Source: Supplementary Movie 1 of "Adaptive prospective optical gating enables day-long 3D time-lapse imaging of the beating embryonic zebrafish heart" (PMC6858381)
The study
The authors develop software that analyses brightfield images of the beating heart of living zebrafish embryos in real time and uses them to time fluorescence images, so that 3D stacks can be collected over long periods without stopping the heart.

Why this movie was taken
It is an explanatory movie introducing optical gating, not a record of one experiment. It opens with a text card about heart motion and 3D imaging. Grey is a representation of part of the heart ventricle; green depicts the single plane of the heart imaged by the light sheet. A white outline surrounds much of the heart in the last frame; its meaning is not stated, but it probably marks the imaged plane. The transgene, fish age, scale and frame timing are not given for this movie, and playback time should not be read as real time. In gating, images are assigned to a phase, meaning a position in the cardiac cycle.

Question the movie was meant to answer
How can a 3D stack be built one plane at a time from a heart that keeps moving, and how do gating strategies differ in the fluorescence images they need?

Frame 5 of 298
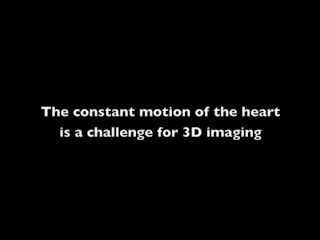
The embryonic zebrafish heart is a small muscular pump whose atrium fills the ventricle, which then ejects blood through the outflow tract. In work on other embryos, each beat starts at the venous inflow and passes through the atrium to the ventricle [PMC3473062]. The action potential spreads through gap junctions between cardiomyocytes, calcium enters and is released inside them, and their sarcomeres shorten; the wall moves inward, then relaxes and refills. The embryonic heart typically beats about two to three times a second, so muscle, endocardium and valve tissue are displaced by many micrometres within a fraction of a second.

That motion is the problem here. A light sheet records one plane at a time, so planes taken at different moments would catch the ventricle at different degrees of contraction and stack into a distorted organ. Stopping the heart would remove the motion but also the flow and mechanical load that help shape it. Because the beat is nearly periodic, the wall returns to almost the same shape at each phase, and gating exploits this.

No heart is shown yet: the opening card states only that constant cardiac motion challenges 3D imaging, so the ventricle's phase, rate and shape cannot be judged.

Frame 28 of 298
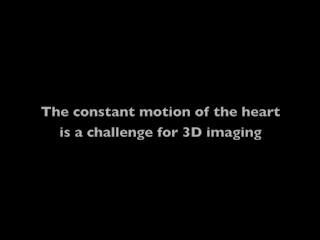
The heart is still not on view, so nothing about the ventricle's contraction, filling or rhythm can be read from this interval. The opening statement about cardiac motion is only fading out, a title transition that carries no biological signal, and the earlier account stands unchanged.

When the model ventricle appears, the useful test will be whether its wall comes back to the same shape at the same phase of each cycle. In living embryos that return is close but not exact, because pacemaker rate drifts with temperature, anaesthesia and development, and the heart itself grows and remodels over hours. A fixed timer would therefore probably slip out of step with the muscle, whereas reading phase from the heart's own appearance can follow it.

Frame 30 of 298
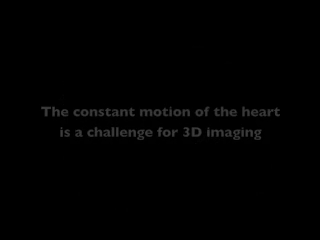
The ventricle has still not appeared, so this interval gives no evidence about its contraction, filling or rhythm. Only the opening statement about cardiac motion changes, dimming almost to nothing, and that fade is an editing transition that says nothing about the heart's activity. The earlier account of the beat and of why it distorts a plane-by-plane stack is neither supported nor weakened.

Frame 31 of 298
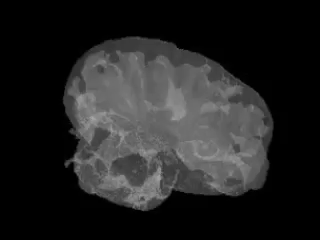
The ventricle now comes into view as the grey model: a rounded, hollow-looking muscular chamber with an irregular paler interior, darker recesses and a fainter outer rim. In zebrafish hearts of a few days, cardiomyocytes delaminate from the compact wall and build trabeculae, muscular ridges that project into the cavity [PMC5477525] and are lined by endocardium. The folds and strands here could be such ridges, but with age, transgene and viewing direction unstated, that is a guess. The paler interior could be lumen seen through or past a translucent wall, or a nearer layer of tissue.

One view cannot tell contraction from filling, so the phase is unknown, and the replacement of the title is an editing cut, not a heartbeat. So much uneven detail suggests the model was rendered from real image data; other work has published a cutaway of a trabeculated zebrafish ventricle rendered from beating-heart images collected by triggered gating [PMC4263077]. Structures this fine would be smeared or misplaced if neighbouring planes came from different phases.

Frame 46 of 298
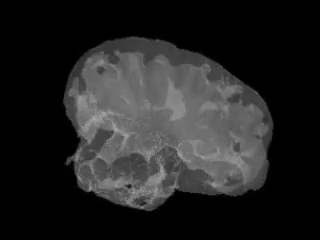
The ventricle goes through what looks like one full beat, emptying and then refilling. The chamber shortens by about a seventh along its long axis, and the scalloped paler interior shrinks much more, so the band between them widens. This fits cardiomyocytes shortening around a cavity: muscle keeps its volume, so the wall thickens as the lumen is squeezed. The chamber stays small briefly, then re-expands as relaxing muscle probably lets it refill. The paler interior is therefore probably the lumen, with the scallops its trabeculated border.

Tissue at the chamber's base opens into a loop and gaps before most of the narrowing, then closes over again. It may belong to the inflow or outflow region, but rendering of weak signal, or tissue leaving the part of the ventricle that was modelled, could also create gaps.

The main wall and its scallops return almost to their starting shape, the property gating needs, though a rendered model returning to its start is weak evidence about a living heart. Fine detail at the base matches less well, so the phase may be close rather than identical.

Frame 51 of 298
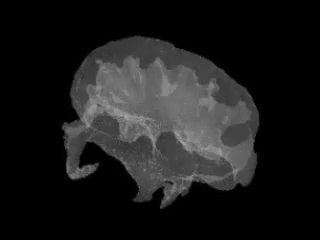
The ventricle starts a second contraction and is probably partway through ejection. Its outer width falls by about a tenth, against about a seventh at the smallest point of the first beat. The paler lumen loses about a quarter of its projected area and the wall band over the outer curve thickens, again as expected of cardiomyocytes shortening at nearly constant volume. The scalloped lumen border becomes more sharply peaked, probably because trabecular ridges crowd together and leave narrow clefts of cavity between them.

The base changes first, as in the previous beat: gaps open there while the main wall has barely moved, and the far wall then draws in. The order and much of the detail repeat so closely that this may be the same stored beat shown again, so the repetition does not by itself tie the basal change to cardiac phase. A strand closing the basal loop also vanishes, leaving a free hook, and living tissue would not tear and reseal every beat. Thin inflow or outflow tissue probably moves out of the modelled volume or becomes too faint to render, so the gaps should not be read as a valve or passage opening.

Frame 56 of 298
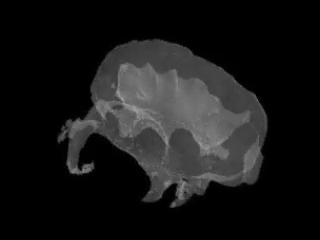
The ventricle completes most of its second contraction and is probably near end-systole. Its outer width falls by about a further twentieth, bringing the total to roughly the seventh seen in the first beat, while the lumen's projected area falls by about another sixth. Most of this shortening comes early; the chamber then stays nearly the same size while both of its ends shift sideways together, probably because the whole heart swings as it empties and its neighbouring chamber fills.

Small lumen pockets along the outer wall disappear, and a dark island enclosed by cavity joins the wall band. The island is probably a trabecula or a fold of muscle, with blood squeezed out of the recess around it as cardiomyocytes shorten and the wall thickens.

At the base, a strand bridges the hook and vanishes again while the main chamber barely changes. That fits thin tissue at the limit of what the model can render, rather than a structure that truly breaks and rejoins.

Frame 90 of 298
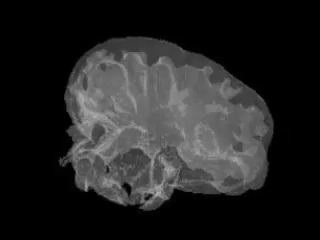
The ventricle refills three times and contracts twice more in this interval, ending refilled. Compared with the last near-systolic view it has widened by about a sixth, the lumen reaches close to the outer surface, and the wall band is thin, as expected when relaxed cardiomyocytes are stretched by incoming blood. Ridges, probably trabeculae, separate as the recesses between them reopen.

Within each cycle of 15 playback frames, the chamber narrows over five or six, holds near its smallest size, then re-expands in three or four. That quicker filling probably reflects muscle relaxation plus atrial contraction, though the atrium is not identifiable. Midway through it, the wall and base break into parallel streaks; planes with slightly mismatched phases would separate most where tissue moves fastest, though frame blending could contribute.

Successive beats match even in fine basal detail, with no drift in size or timing, so the model almost certainly replays one reconstructed beat. Its regularity therefore says nothing about how steady a living heart is.

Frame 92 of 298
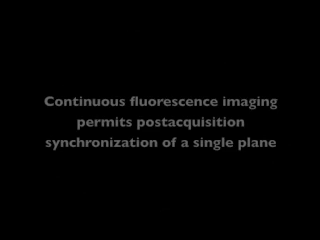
The ventricle leaves view in its filled state, cut away for a new statement, so this interval adds nothing about its contraction or filling. The card introduces the first strategy: fluorescence is recorded continuously from one plane, and the images are put in step with the heartbeat afterwards.

This works because a fixed plane sees nearly the same series of tissue shapes on every beat. Images caught at arbitrary moments over several beats can therefore be sorted by phase into one cycle, even if beat length varies a little. Sorting gives the order within that plane only; neighbouring planes must still be matched to a common phase before wall and trabeculae line up in depth.

The biological cost is light. Many more fluorescence images are taken than a stack needs, and the exposure bleaches fluorophore and can be phototoxic, even disturbing embryo development at the accumulated doses of long-term imaging [PMC4263077].

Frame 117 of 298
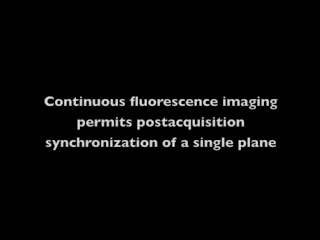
The ventricle stays out of view throughout this interval, so nothing can be read about its contraction, filling or rhythm. The statement about continuous imaging only reaches full strength and starts to fade, which is editing rather than cardiac activity.

A light sheet held at one position samples a fixed place in space, not a fixed set of cells. As the wall shortens, twists or swings, different cardiomyocytes and trabeculae probably enter and leave that plane during the cycle. Sorting by phase still works, because at a given phase nearly the same tissue returns to the sheet. A structure that vanishes from such a plane may therefore have moved out of it rather than changed.

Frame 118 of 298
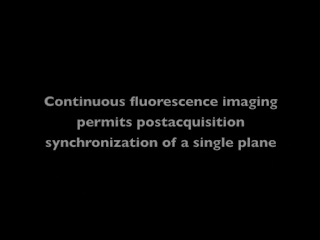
The ventricle is still out of view, so this single step says nothing about its contraction, filling or rhythm. Only the statement about continuous imaging dims further, an editing fade with no cardiac meaning, and the account of phase-sorting within one plane is neither supported nor weakened.

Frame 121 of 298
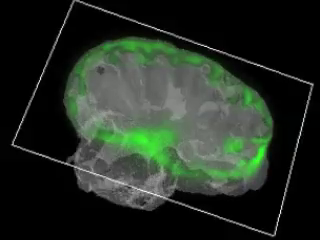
The ventricle is back in a filled-looking state, now with the single light-sheet plane laid through it, presumably framed by the outline. Fluorescence follows the wall as a thin band around a broad interior with almost no signal. This supports reading the interior as lumen and the band as muscle, and suggests a myocardial reporter, though the transgene is not given.

Short spurs project inward from the band, and a separate labelled island lies within the cavity near the far end. These are probably trabeculae: a ridge crossing the sheet would look like an isolated island even if it joins the wall at another depth.

The thickest, brightest signal lies along the side facing the base, where the wall may be cut obliquely or be thicker, so brightness alone need not mean higher expression. Much of the basal tissue lacks signal, probably because it lies outside this plane. One view shows no motion, so sorting by phase cannot yet be judged.

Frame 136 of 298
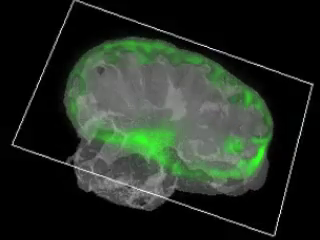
The ventricle runs through one full beat inside a stationary light-sheet plane, narrowing by about a seventh and then refilling. The labelled band along the outer curve roughly doubles in thickness around a shrinking, nearly unlabelled interior and thins again as the chamber widens. This is the best evidence so far that the band is muscle and the interior lumen, since the thickening appears within a single optical section, although tissue moving through the plane could add to it.

The labelled island at the far end joins the wall's inward spur during contraction and separates on filling. This fits a trabecula pressed toward the wall, or its attachment moving into the plane.

Fluorescence persists at every phase, as continuous imaging requires. The filled pattern nearly returns, which illustrates how images could be sorted by phase but does not test it, because the label is probably replayed with the model.

During fast refilling the model splits into parallel contours while the single-plane label stays one smooth band. That favours mismatched planes over frame blending, though the label's soft edge could hide a small doubling.

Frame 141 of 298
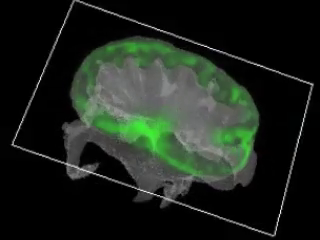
The ventricle begins another contraction and is probably in early-to-mid ejection, having lost about a tenth of its width. The far end barely moves at first, then draws inward sharply and slows, while the opposite end moves less and the outer curve hardly at all. Shortening along the chamber is therefore uneven, although swinging of the whole heart could contribute.

The labelled band broadens as the lumen shrinks, and its inward spurs fit between the sharpened lumen scallops. That match strengthens the reading of the spurs as trabeculae bordering blood-filled recesses. At the far end, the island links with the wall around a small dark pocket, probably a recess being closed off.

The basal gaps again open before the far wall moves, but this may be the same beat replayed. The basal tissue stays unlabelled even where it falls within the outline, so it probably lies at another depth or lacks the reporter. The wall signal persists throughout, as continuous imaging requires.

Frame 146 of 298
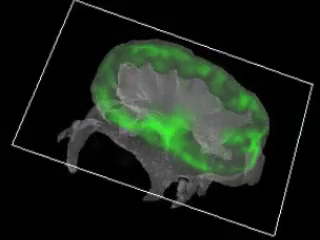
The ventricle finishes shortening and is probably near end-systole: its width falls by about another twentieth, almost all of it early, while the lumen shrinks further and small recesses along its border disappear. Cardiomyocytes are probably squeezing blood out from between thickened trabeculae.

The chamber then keeps nearly the same size but swings toward its far end, which moves outward while the opposite end continues inward. The stationary light-sheet plane makes this displacement clear. Several bright patches of the labelled wall travel with the muscle, so some of the same tissue probably stays in the plane even as other cells enter or leave it. At the far end, the small dark pocket beside the island moves with the wall and stays distinct, so this recess does not close completely even near end-systole; it may hold a little blood or unlabelled tissue.

The basal strand again bridges the hook and then vanishes. Its return at the same point of the cycle suggests a feature of the replayed reconstruction rather than random flicker in rendering, but it is not independent evidence for a phase-linked tissue change.

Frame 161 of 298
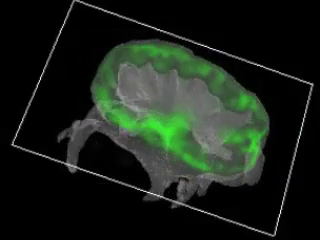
The ventricle relaxes, refills and contracts back to almost exactly its earlier near-systolic state, so nothing lasting has changed in the tissue. The chamber outline, the lumen scallops and even the bright patches of labelled wall all match. A living heart drifts slightly from beat to beat and fluorophore bleaches, so this match almost certainly means the fluorescence is replayed along with the model: it shows how gating works without testing it.

At mid-cycle the ventricle is about a sixth wider and its labelled wall is thin and stretched, while basal tissue forms a rounded, nearly closed mass that breaks into strands as contraction begins. An atrium should be emptiest when the ventricle is full, and an elastic outflow chamber fullest during ejection. The base fits neither simply, so it is probably tissue at the ventricular inlet or outlet that the modelled volume captures only in part.

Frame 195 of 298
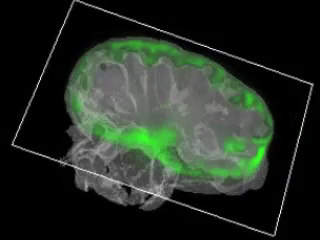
The ventricle completes two more beats and ends refilled, about 15% wider than at its near-systolic start, with the labelled wall stretched thin over the outer curve and trabecular spurs spaced apart by reopened recesses. About four fifths of that widening comes from the end opposite the labelled island.

Within one beat, the two ends move in sequence. The island end draws in first, then returns outward while the opposite end is still moving inward; over the whole beat that opposite end moves later and farther. The chamber stays near its smallest during this handover, so it is probably swinging rather than filling, perhaps pulled by neighbouring tissue; a contraction wave travelling along the wall could also stagger the ends.

Refilling again takes fewer playback frames than emptying. The far-end wall becomes about twice as bright when the ventricle is full as during mid-contraction, probably because tissue shifts through the plane, since reporter expression cannot change within a beat. The filled states match in fine detail, further supporting replay.

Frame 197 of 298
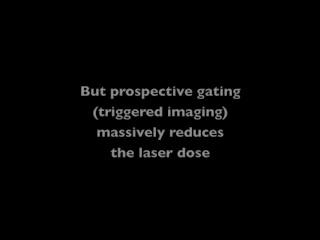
The ventricle is cut from view in its filled state, so nothing can be read about its next contraction. The new statement introduces prospective gating, in which imaging is triggered, and says that this massively reduces the laser dose. That agrees with my earlier point about the light cost of continuous imaging, but it is a claim, not a measurement of bleaching or tissue health.

Here the beat's phase has to be known before the exposure rather than worked out afterwards. Brightfield images follow the wall without exciting the fluorophore, and the software probably predicts when the muscle will next reach a chosen shape, since recognising it on arrival would be slightly late. Prediction depends on the pacemaker staying steady over a fraction of a beat, a looser demand than steadiness over hours. The cost is that each trigger captures one phase, not the whole contraction. When the ventricle returns, wall fluorescence should appear only briefly, at the same shape each beat.

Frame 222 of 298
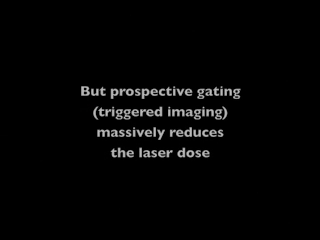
The ventricle stays out of view throughout, so nothing can be read about its contraction, filling or rhythm. The statement on triggered imaging only reaches full strength and begins to fade, which is editing, and the case for a lower laser dose is neither supported nor weakened.

The beat already shown suggests what a trigger must cope with. A small timing error would matter most during rapid refilling, when the wall moves fastest, and probably less near end-systole. Even there the chamber swings while its size holds, so matching its size alone would not guarantee that the same muscle and trabeculae lie in the sheet.

I should qualify my last prediction: because the model beat is probably replayed, brief fluorescence at one repeated shape would illustrate triggering without showing how precisely it follows a living heart.

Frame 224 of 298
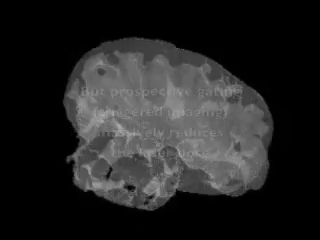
The ventricle returns in a filled-looking state, probably near end-diastole, but this time its wall gives no fluorescence and no light-sheet plane is marked. The broad scalloped lumen reaches close to a thin outer band, and the basal tissue is again a rounded, nearly closed mass with only small gaps, as in the earlier filled views.

At a similar shape under continuous imaging, the wall band and trabecular spurs were labelled. Their silence here would not mean that cardiomyocytes have lost the reporter, because a fluorophore emits only while it is excited. The absence fits triggered imaging, with the muscle left dark until a chosen phase, but the plane may simply not have been drawn yet as the title fades.

One view shows no motion, so contraction cannot be judged. The test is whether the wall lights up briefly, and at which degree of shortening.

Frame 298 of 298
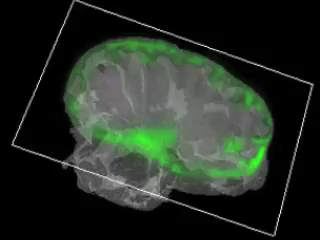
The ventricle beats five times in this interval and its wall is lit only once per beat, when the chamber is nearly full, which is the test I set for triggering. Each flash lasts two of the 15 playback frames in a beat. Late in rapid refilling, with the chamber still about 3% short of its full width, the wall is dark and no plane is marked. In the next frame, as the end opposite the labelled island finishes moving outward, wall, island and outline appear together; the outline therefore very probably marks the imaged plane. The wall then goes dark again while the ventricle is still about 99% of full width, before the main contraction.

The cardiomyocytes have not switched expression: their reporter is presumably present throughout and emits only when excited. The chosen phase is probably near end-diastole, when the lumen is wide, the wall thin and motion slowing. Just before it, the still-moving end and the base break into parallel streaks, consistent with small phase errors mattering most in fast tissue.

The dark wall through contraction and refilling, with no title present, shows that the plane was not merely undrawn during the fade. The five flashes fall at the same shape, so repeated triggering is illustrated. In a replayed beat that match does not measure how precisely triggering follows a living heart, and one unmoving plane is not yet a 3D stack.

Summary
In a zebrafish ventricle, cardiomyocytes shorten around a blood-filled lumen; the wall thickens and trabeculae crowd together, then relaxation and filling stretch the wall thin again. The model ventricle does this in four beats (frames 31–90), narrowing by about a seventh while the lumen's projected area falls by more than a third. Each beat lasts 15 playback frames: narrowing over five or six, a hold near the smallest size, then refilling in three or four. Successive beats match so closely that one reconstructed beat is almost certainly replayed. In frames 121–195 the wall is fluorescent throughout five beats within one stationary plane. The base-facing wall moves gradually toward the lumen, then snaps back.

From frame 224 the wall stays dark except for two frames per beat (237–238, 252–253, 267–268, 282–283, 297–298), at the same phase each time, as rapid refilling ends; it goes dark again while the ventricle is still nearly full. Reporter expression has not changed; the cardiomyocytes are presumably excited only at that phase. True heart rate and phototoxicity cannot be read from playback.

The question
The movie answers partly. It clearly contrasts the strategies: continuous imaging shows fluorescence at every phase (frames 121–195), whereas triggered imaging shows it only near full dilation, once per beat (frames 224–298). Two of every 15 playback frames illustrates lower exposure but is not a measured dose; the text with companion Supplementary Movie 9 lists one image per plane for prospective gating against 106 for retrospective gating. Other work likewise describes triggering as avoiding surplus fluorescence images [PMC4263077]. The movie also shows why phase matters: wall and lumen differ greatly between frames 161 and 298. Stack building is only implied: repeating the trigger at successive depths should align planes, but the plane never advances and no stack appears. Because the beat is replayed, triggering precision in a living heart is untested.

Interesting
1. The two ends of the ventricle move in sequence, the island end first (136–195). This could reflect a travelling contraction or whole-heart swing. Motion is clear; cause uncertain. Calcium or voltage imaging with cell tracking would separate them.

2. Most trabecular recesses narrow or close during contraction, and the labelled island joins the wall (139–161, separate again by 195), but a small dark pocket beside the island persists near end-systole. Trabeculae may squeeze blood from most of these clefts, or tissue may move through the plane. Moderately confident of narrowing, less of its function. Phase-resolved volumes of myocardium and endocardium with tracked blood cells would test this, as would comparing *erbb2* mutants, which lack trabeculae [PMC5477525].

3. Refilling takes fewer frames than emptying. Atrial contraction and elastic recoil could drive it, but the streaked frames may mark phase mismatch or a replay seam, so confidence is low. Fast brightfield imaging of both chambers over many beats, with and without atrial contraction, would tell.

